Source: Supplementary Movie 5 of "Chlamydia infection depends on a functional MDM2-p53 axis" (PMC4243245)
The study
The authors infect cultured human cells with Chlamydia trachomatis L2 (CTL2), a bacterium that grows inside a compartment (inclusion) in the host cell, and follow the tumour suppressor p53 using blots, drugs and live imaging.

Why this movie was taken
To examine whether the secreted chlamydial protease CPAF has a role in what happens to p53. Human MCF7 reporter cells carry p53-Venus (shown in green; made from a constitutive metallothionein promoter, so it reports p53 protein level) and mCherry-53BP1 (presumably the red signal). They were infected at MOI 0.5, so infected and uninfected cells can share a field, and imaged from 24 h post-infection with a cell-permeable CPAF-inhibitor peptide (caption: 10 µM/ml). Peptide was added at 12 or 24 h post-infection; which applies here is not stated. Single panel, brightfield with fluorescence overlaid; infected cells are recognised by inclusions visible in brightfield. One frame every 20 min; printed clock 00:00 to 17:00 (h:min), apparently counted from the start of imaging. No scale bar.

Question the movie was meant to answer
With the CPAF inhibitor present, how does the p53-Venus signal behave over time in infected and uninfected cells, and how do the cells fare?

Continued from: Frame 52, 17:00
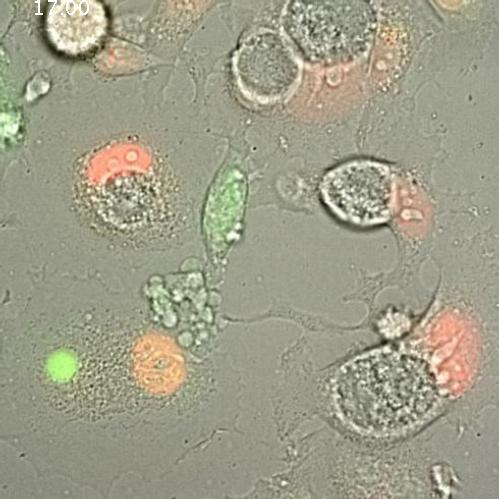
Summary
Chlamydia grows inside inclusions that press on and turn with host nuclei. Because p53-Venus comes from a constitutive promoter, its level mainly reports how quickly the protein is destroyed. From 24 to 41 h post-infection (clock 00:00–17:00), nuclei beside clear inclusions kept 53BP1 but stayed p53-poor; one, at upper left, gained a faint Venus signal that peaked near 06:20 and faded. The lower-left nucleus, with no distinguishable inclusion, made a clear p53 pulse: it rose from about 02:40, peaked at three times its starting level at 06:00–06:40, and fell. Inclusions kept growing under the peptide; the dense one near the top roughly doubled in area by 11:40 and met its neighbour at 12:00 without fusing by 17:00.

The lower-right host lost its nuclear compartment by 07:40, split into lobes at 10:40, and rebuilt one nucleus by 11:20–11:40, shedding only a small fragment. A Venus-rich cell without an evident inclusion was round from 06:40, broke into lobes at 14:00 and had shed blebs by 17:00. The central infected cell contracted late.

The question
The movie answers this partly. With the inhibitor present, nuclei beside clear inclusions stay p53-poor (00:00, 05:20, 13:00, 17:00), while the lower-left nucleus pulses (02:40–09:00). The untreated companion movie looks alike: an inclusion-free nucleus pulses repeatedly, and an infected nucleus that starts with Venus loses it within about four hours. With nutlin, which blocks MDM2, infected nuclei brighten within two hours, so the reporter can still respond during infection. Together these favour MDM2-dependent host degradation over CPAF. Other work found that many reported CPAF substrates were cut only after cell lysis (PMC3410858); imaging living cells avoids that artefact.

Most infected cells survive, one after an abnormal division; the clearest fragmentation is in the Venus-rich cell. Neither Venus-positive cell is proven uninfected, the movie does not show that the peptide worked, and p53 may have been lost before imaging or treatment. One field per condition is a small sample; a check of peptide activity and a CPAF-null strain are needed.

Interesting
Nucleus and inclusion rotate persistently: the upper-left pair makes just over three turns, almost all counterclockwise, fastest while its host is rounded up (about 10:00–13:40). Dynein pulling near the centrosome, with less drag in a rounded cell, could explain this. The rotation is certain, the mechanism a guess. Tests: label centrosomes, inhibit dynein, disrupt LINC complexes, and score direction in many cells.

An infected cell survives about three hours of apparent mitosis and a failed division without a p53 rise (07:20–13:00). An untreated infected cell also loses its nuclear compartment and stays rounded for over four hours, so infection rather than the peptide may cause this. Infection may also blunt the checkpoint that normally stops such cells. I am fairly confident of mitosis and less so of the checkpoint idea, since p53 was low beforehand. Tests: image H2B and tubulin, then add nutlin to see whether p53 can still be stabilised.

The lower-left Venus body stays intense for 17 h while nuclear p53 beside it rises and falls, so aggregated p53 may be protected from degradation. A similar body persists in an untreated cell. In the infected upper-left cell the much fainter Venus body dims after 07:00 and is gone by 14:20. The persistence is clear and the body's identity uncertain. Tests: FRAP, with ubiquitin, vimentin and γ-tubulin staining.

